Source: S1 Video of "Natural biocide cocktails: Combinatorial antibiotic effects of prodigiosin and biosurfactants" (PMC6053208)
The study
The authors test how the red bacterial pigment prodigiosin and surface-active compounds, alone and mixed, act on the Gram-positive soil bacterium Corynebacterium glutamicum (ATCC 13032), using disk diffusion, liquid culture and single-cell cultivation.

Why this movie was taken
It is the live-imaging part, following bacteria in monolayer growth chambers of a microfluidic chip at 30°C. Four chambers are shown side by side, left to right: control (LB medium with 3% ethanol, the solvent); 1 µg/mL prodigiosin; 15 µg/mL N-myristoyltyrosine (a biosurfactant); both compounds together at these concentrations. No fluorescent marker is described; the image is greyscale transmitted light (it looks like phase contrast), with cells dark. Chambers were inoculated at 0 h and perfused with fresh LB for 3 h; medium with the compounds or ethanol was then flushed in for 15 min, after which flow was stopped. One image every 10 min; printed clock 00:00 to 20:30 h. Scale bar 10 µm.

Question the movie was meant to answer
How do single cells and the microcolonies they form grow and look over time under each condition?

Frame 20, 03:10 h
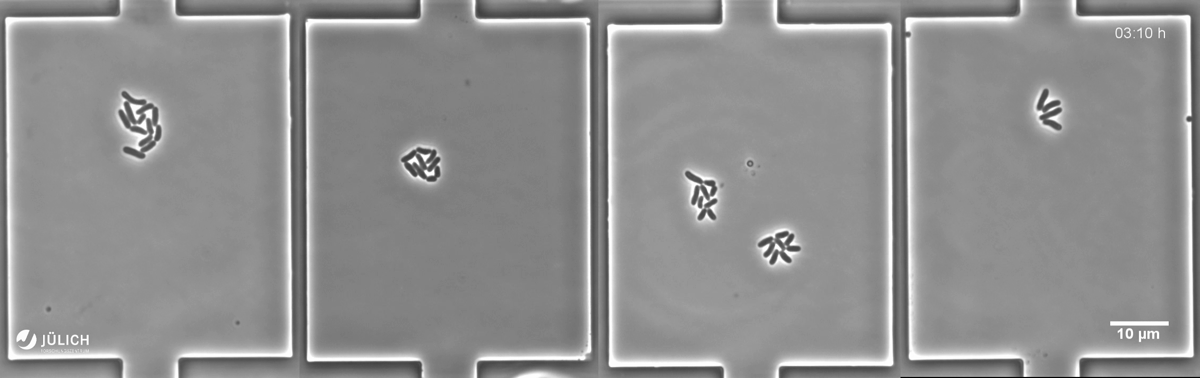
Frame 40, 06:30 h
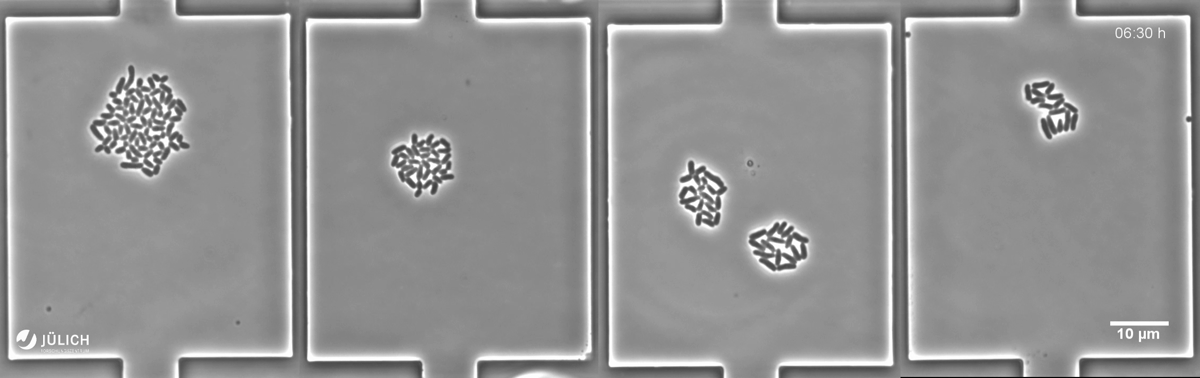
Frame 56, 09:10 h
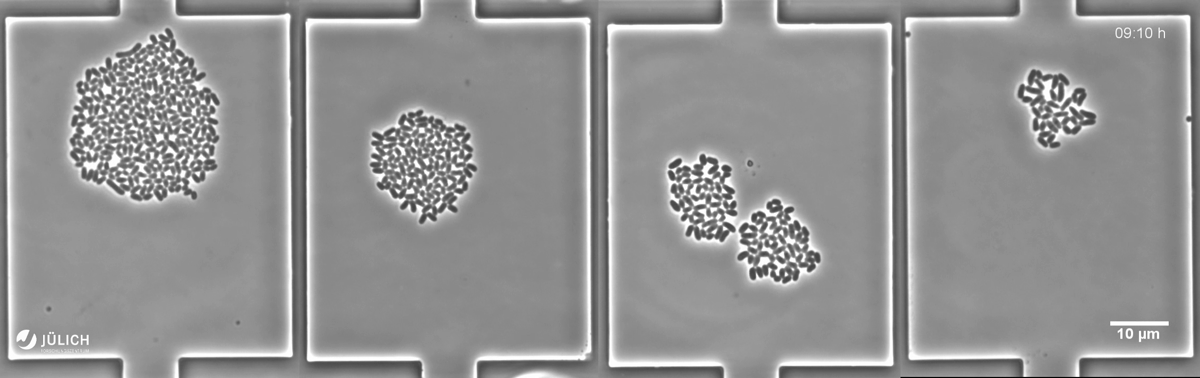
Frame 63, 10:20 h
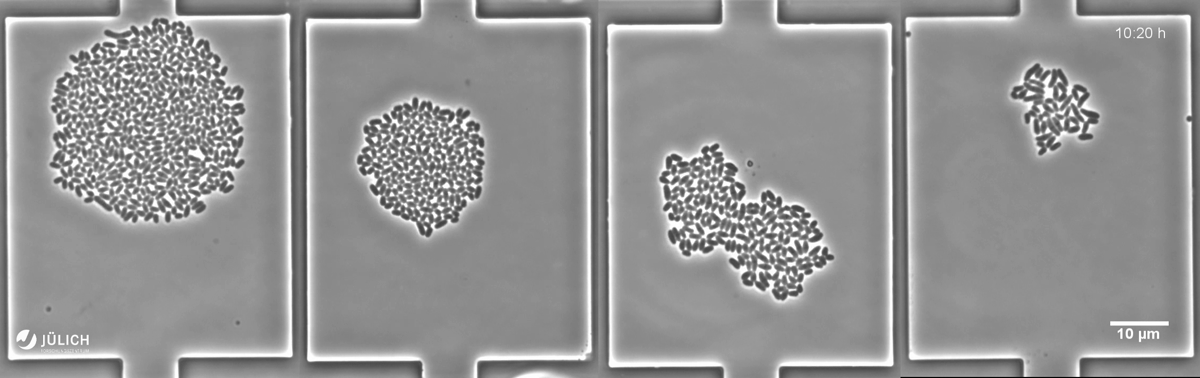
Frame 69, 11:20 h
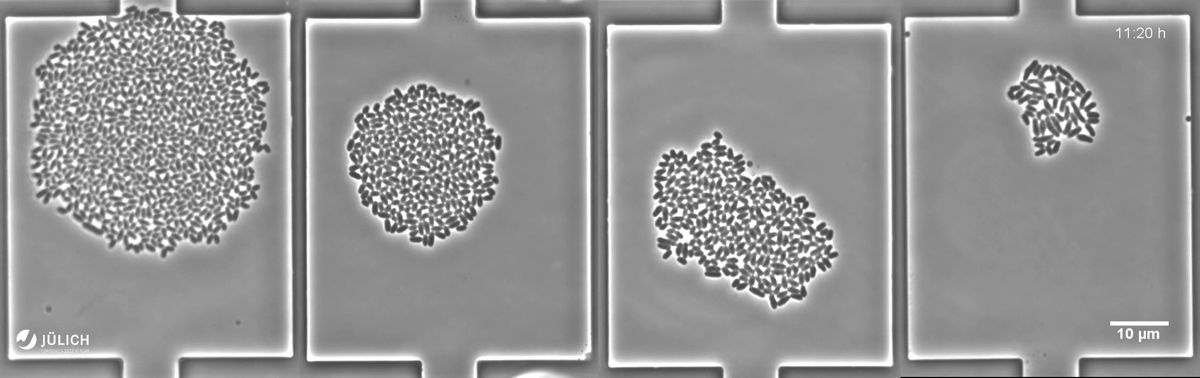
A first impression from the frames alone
Possible inoculum effect: compound per cell, not synergy alone, may separate escape from arrest. Seen: exposure begins with about 12 control, 10 prodigiosin, 17 surfactant and only 4 combination cells. The prodigiosin colony loses ground early, then matches the control. The combination, with the least biomass to share the dose, is the one that stops. Established: hydrophobic antimicrobials partition into cells and often show inoculum effects. Inference: with flow stopped, growing biomass could dilute bound pigment below a threshold (escape), while a very small colony stays above it (arrest). The paradox is that inhibition grows while dose per biomass should fall, so damage must accumulate, compound must keep arriving from the channels, or a slow secondary change must occur.

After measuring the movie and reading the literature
Starting colony size not shown to decide arrest
The one filmed colony that stopped growing under two antibacterial compounds did begin with the fewest cells, but they were long cells holding about 70% of the biomass of the colony that recovered under one compound, and in the paper's plotted curves colonies of similar size on the mixture both stopped (3 of 5) and kept growing (2 of 5), so starting number is not shown to decide the outcome.

The test this idea needs, fate against cell number at dosing over many combination chambers, cannot be run: the movie has one such chamber, and the paper's printed areas are unreadable at 3 h. What follows weakens the idea without excluding it.

A hydrophobic poison shared among few cells may hit each harder. The first reader asked whether the colony under prodigiosin plus N-myristoyltyrosine stopped because only four cells shared the dose.

The counts are right: about 12 control, 10 prodigiosin, 17 surfactant and 4 combination cells at 3:10 h. But the four are long and become eight by 3:50 h. In cell area the combination colony had 11 um2 against 15 um2 under prodigiosin, 0.73x rather than 0.4x. It was still the smallest.

Prodigiosin lagged, then matched the control (0.42 against 0.37 per hour at 7-9 h); the combination slowed to zero by about 15 h. Part of the lag is a slow-down in all four chambers near 5.7-6 h, control included. Its cause is untested; its depth was greatest in the combination.

If growth alone diluted the dose below a threshold, growth should have rescued the colony. In this one case it did not: the colony passed prodigiosin's exposure outline at 4.0 h and the control's at 5.2 h, grew 8.7-fold, and arrested. The reader foresaw this and added accumulating damage or resupply, which nothing here tests.

The paper followed 60 microcolonies per condition. Single compounds gave uniform responses; about 55% of combination chambers arrested, the others grew after a long lag. Fig 4B prints five combination curves. All five lie in one band near 7.5-8.5 h; three arrest and two escape, and one escaper overlaps the movie's own colony until about 12 h. Two of three prodigiosin curves adjoin the same band near 5-6 h and escape. Similar size, then, did not mean similar fate in these colonies. The authors attribute the split to cell heterogeneity; survivors showed unchanged susceptibility.

Limits: the five curves were selected and traced by eye. My outlines agree with the movie colony's curve near 12 h but most run above the printed band at 7.5 h; I withdraw an earlier reading that this colony ranked high at 5 h.

Inoculum effects are documented for other drugs, and small E. coli populations under streptomycin also split between growth and death. I found none tested for prodigiosin. Starting number here is an untested confounder; the arrest itself is already reported in the source paper.

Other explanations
1. Inoculum effect per chamber (first reader). For: fewest cells, lowest biomass and deepest pause in the chamber that arrests; absorption or per-cell effects are shown for other drugs. Against: n = 1 per treatment, size wholly confounded with drug; biomass gap to prodigiosin 0.73x; arrest came after 8.7x growth; curves of similar area part ways in Fig 4B. Chambers open to channels at both ends, so a private dose is doubtful (inference). Main cause about 8%; modest modifier of the odds about 15%. The reader's added clauses (accumulating damage, resupply) are untested.
2. Drug synergy alone, no colony variation. For: the bulk checkerboard shows stronger joint inhibition at lower doses. Against: about 45% of combination chambers do not fully arrest. About 7%.
3. Poor health before treatment. Against: combination pre-exposure rate 0.67/h, control 0.68/h, prodigiosin 0.60/h. About 3%.
4. Nutrient or oxygen limitation after flow stops. For: near-simultaneous slow-down in 4 of 4 chambers. Against as cause of arrest: all resume and three grow far larger. About 7%; plausible for the shared pause, cause untested.

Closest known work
Nearest: PMC6053208 (source, opened): same movie; arrest, delayed escape and lag already reported. Left over: only the cell counts and biomass at dosing, which are not shown to matter.
PMC6298785 (opened): LL37 on E. coli; retained by arrested cells, MIC depends on density even in dilute cultures, 13 microcolonies with arrested and growing cells. Same dose-per-cell idea; uptake observed; other drug and organism.
PMC7831100 (opened): bulk E. coli, small inocula decline and larger ones grow (bistability).
PMC7039976 (opened): cefotaxime in closed droplets, amount per bacterium sets inhibition.
PMC12849860 (opened): about 8 E. coli per droplet; under streptomycin some populations grow and others die. Closest to the split; other drug and organism.
PMC4729933 (opened): prodigiosin lysis of B. subtilis depends on growth phase; no density test in the passages read.
PMC5072716, PMC7998646 (abstract openings only): density-dependent inhibition; inoculum effect on a biochip.
No inoculum-effect test for prodigiosin was found in the searches made.

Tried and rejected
Withdrawn after checking: that the movie's combination colony was near the top of the five at 5 h. Six outline methods give 38-62 um2, against a printed band of about 40-63, so the rank is unresolved. Global dark-pixel area: fails in packed colonies. Watershed counts: over-split. Pixel digitising of Fig 4B: file not mounted, crops read by eye. Fate against number within the movie: impossible, one chamber per treatment; the two surfactant colonies share a chamber and fuse. Rate at equal outline (about 125 um2): combination 0.19, prodigiosin 0.45, control 0.44 per h; it suits a treatment effect, but time since dosing differs (9.0, 7.3, 4.7 h) and an inoculum model also allows it.

